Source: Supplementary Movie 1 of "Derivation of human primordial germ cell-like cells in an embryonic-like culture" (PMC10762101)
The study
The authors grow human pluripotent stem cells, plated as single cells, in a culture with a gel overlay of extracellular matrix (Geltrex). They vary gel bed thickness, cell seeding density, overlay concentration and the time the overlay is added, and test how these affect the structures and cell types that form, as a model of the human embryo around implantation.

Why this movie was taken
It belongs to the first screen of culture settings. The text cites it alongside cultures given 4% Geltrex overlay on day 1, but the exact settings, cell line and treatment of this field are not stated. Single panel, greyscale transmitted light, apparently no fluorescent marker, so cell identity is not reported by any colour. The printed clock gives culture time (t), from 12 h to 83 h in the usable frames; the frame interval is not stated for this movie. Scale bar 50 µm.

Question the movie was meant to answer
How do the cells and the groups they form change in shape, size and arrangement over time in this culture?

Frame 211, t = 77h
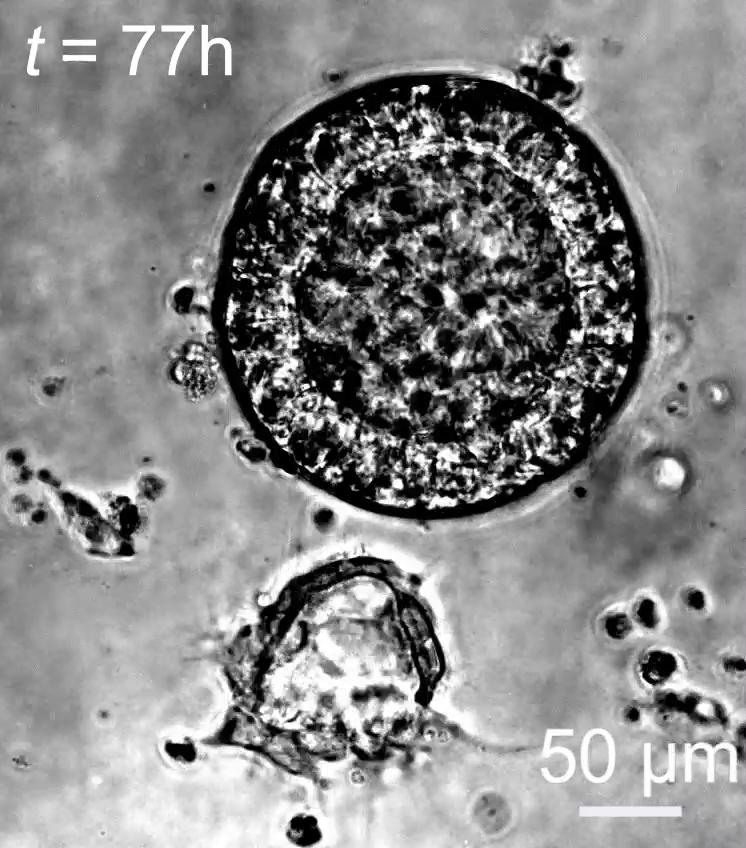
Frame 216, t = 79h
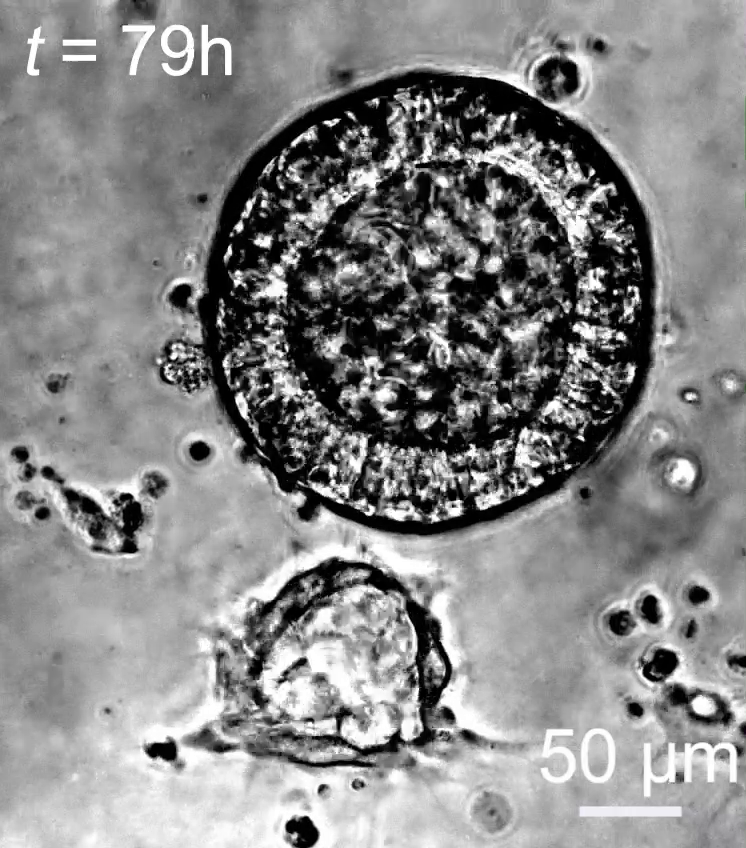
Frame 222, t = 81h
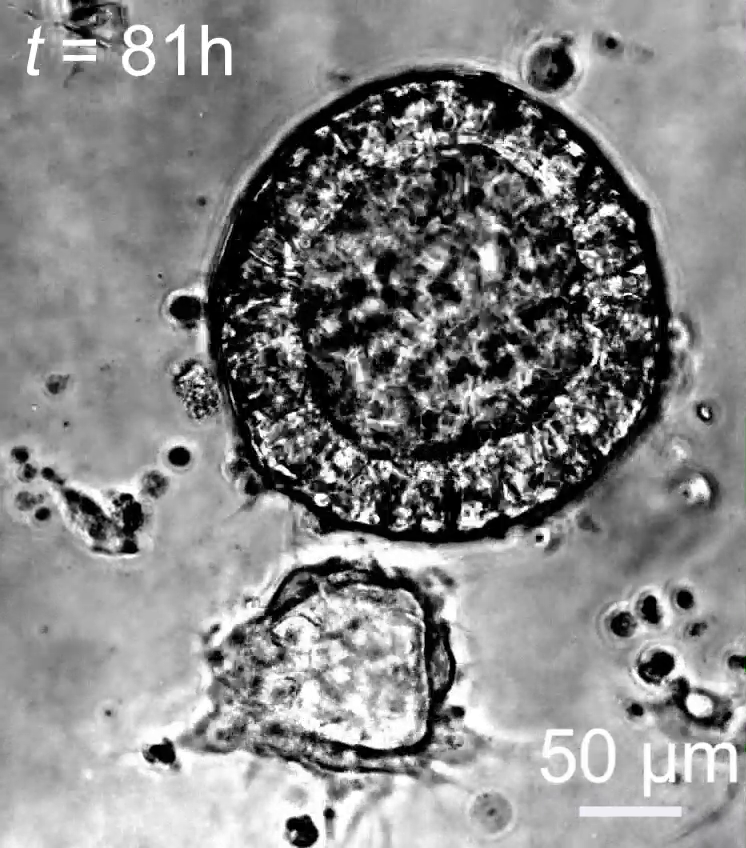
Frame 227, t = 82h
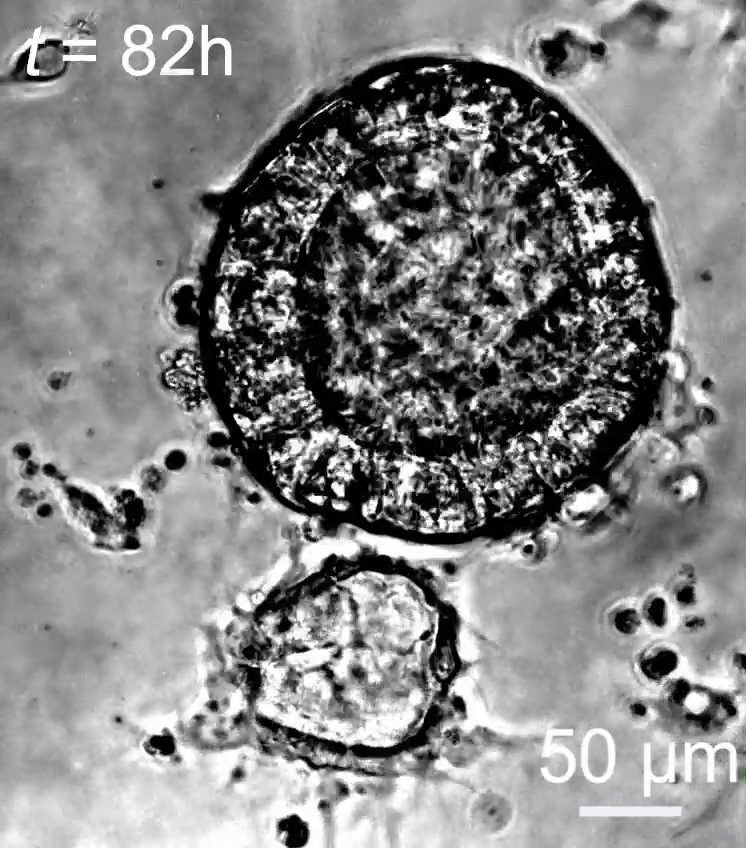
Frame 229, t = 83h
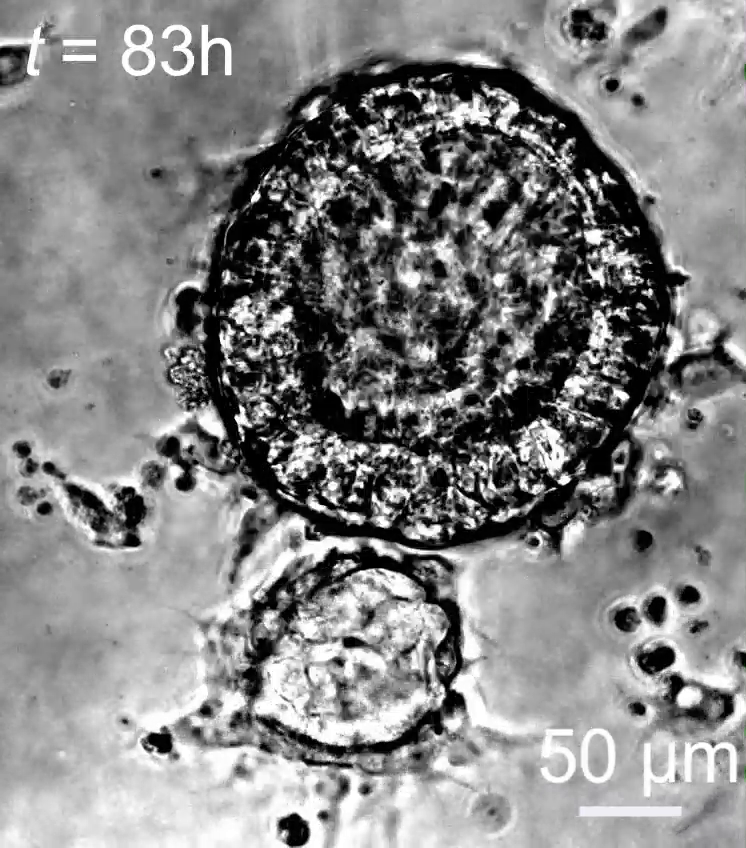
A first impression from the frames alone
Elongated bodies enter the field from outside just as angular cells appear on the cyst's flanks. Seen: dark or elongated bodies absent earlier appear at the top left at 81-82 h and top right at 82-83 h, while angular bodies appear along the cyst's right and lower-right flanks. The notes discuss only emergence from the cyst. Inference: either many structures in the dish release motile cells at the same time, a culture-wide switch, or the flank cells are immigrants that arrived from neighbouring structures. These readings have opposite meanings for an EMT-like exit. Loosened debris carried by flow is a third option.

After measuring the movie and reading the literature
Lone cells arrive as angular cells emerge
In the last four hours of one movie, about three crawling cells enter the field from outside while angular cells appear around the main cyst; one flank clearly shows cells coming out of the cyst's own wall, and the origin on the other flanks stays open.

What cannot be settled comes first. There is no marker, one focal plane, one cyst, and no view beyond the field or past 83 h. Whether the cells undergo EMT, whether a dish-wide switch occurs and where the incomers came from are all untested.

What is there. About three bodies enter the field. The clearest crosses the top edge at 78-79 h, earlier than the reader's start, stretches and forks, becomes a spindle, and is leaving by the left edge at 83 h. It never reaches the cyst. Two more come in at upper right from 81 h. Border texture in these strips exceeds anything in the preceding 150 frames, and the left debris clump barely moves meanwhile. The top-left body at least is a living cell. Around the cyst, near-wall texture rises in 7 of 12 sectors, against 1 of 12 in an earlier window of the same movie. These include upper left and lower left, which the reader missed.

Where the flank cells come from. A plot of texture against distance from the wall can see an immigrant: at upper right one moves from 74-99 µm to 24-44 µm over two hours. Applied to the seven rising sectors, it gives one clean answer. At upper left the outer zone stays at 2 % or less while the wall changes, and a bump turns into a spike and then a triangular body off the wall. On the right, signal fills outward from 222 to 227, but the field ends about 30 µm away and signal also appears at the edge at 228. At lower right the outer zone rises in one sector, against simple exit; the sectors facing the second cyst are too cluttered. Some right-flank signal is an older out-of-focus body. Exit from the wall is thus shown at one flank and only likely elsewhere. None of the three incomers is seen to join the flank.

A shared trigger? A dark frame and sample shift at 77 h show the dish was disturbed, perhaps by the daily medium change. Entry follows within two hours. A similar dark frame at 34 h had no comparable sequel, but that is one event each way.

Print. The source paper treats this movie as cyst formation and its supplementary captions do not cover it. The nearest paper, in the same gel system, describes SNAI1-dependent emigration from the columnar pole of bipolar cysts, evident after day 4. What is left as new is an earlier, many-sided change in one all-columnar cyst. A wider, longer, mosaic-labelled movie would decide.

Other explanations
1. Flank cells are immigrants. For: same hours; an incomer is within 24-44 µm of the upper-right wall at 229; outer rise at 60 degrees; right-edge signal at 228. Against: the top-left cell leaves by the left edge; the 210-degree sector has no inward track; right-flank change begins by 222, before the top-right body nears the wall. Arrival from above or below is untested. 0.2 as the main source.
2. Drifting debris. For: dish disturbed at 210; a dark clump sits at the upper-right wall; an old out-of-focus ring at the right flank (208-215) becomes the blister of 221-222. Against: forking, turning shape of the top-left body. 0.05 for that body; up to 0.15 for the less sharply seen top-right ones; a real part of the right-flank signal.
3. Handling or medium change at 77 h as trigger. For: first entry 1.5-2 h later; daily replenishment. Against: after the similar dark frame 83 (34 h) the top, right and left strips show no comparable entry through frame 209 (maximum 11.5 %). One event each way. 0.2 as a contributor.
4. Focus change. It can bring flank bodies into view but cannot explain entry by one edge and exit by another. 0.05 for the corners, 0.1 for the flanks.

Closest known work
PMC5547056 (opened): nearest. Same 4 % Geltrex amniogenic system; live imaging every 2 h and staining show single cells emigrating focally from, and only from, the columnar pole of bipolar PASE cysts, BRA+, ECAD lost, SNAI1-dependent, evident after day 4, 58/173 on day 5. What is left as new: one cyst that looks columnar all round, with near-wall change in 7 of 12 sectors (clean wall exit in 1) at about 82 h, and about three strays crossing the field at the same time. No markers here.
PMC10762101 (opened; source): TBXT+ cells and MeLCs on day 3 in irregular cysts.
PMC8106232 tried, not in the open collection. Simunovic 2019 searched, not found. PMC10584676 and PMC9627701 seen in search results only.

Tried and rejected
Withdrawn: the claim that a check shows an empty gap beyond the right wall; a check shows that only 23 % of that zone is inside the field. Also narrowed: 'in-plane evidence favours exit' now rests on 1 clean sector. The sector test had 1 false rise in 12 on the earlier window (60 degrees, just over the limit) and two falls at the end. Top-left tracking is rough because the clock overlies it. Whole-frame differences and mean-texture onsets were too noisy. Phase correlation failed on an argument and was replaced by template matching; the right debris pair matched poorly (0.4-0.8) and is not used.

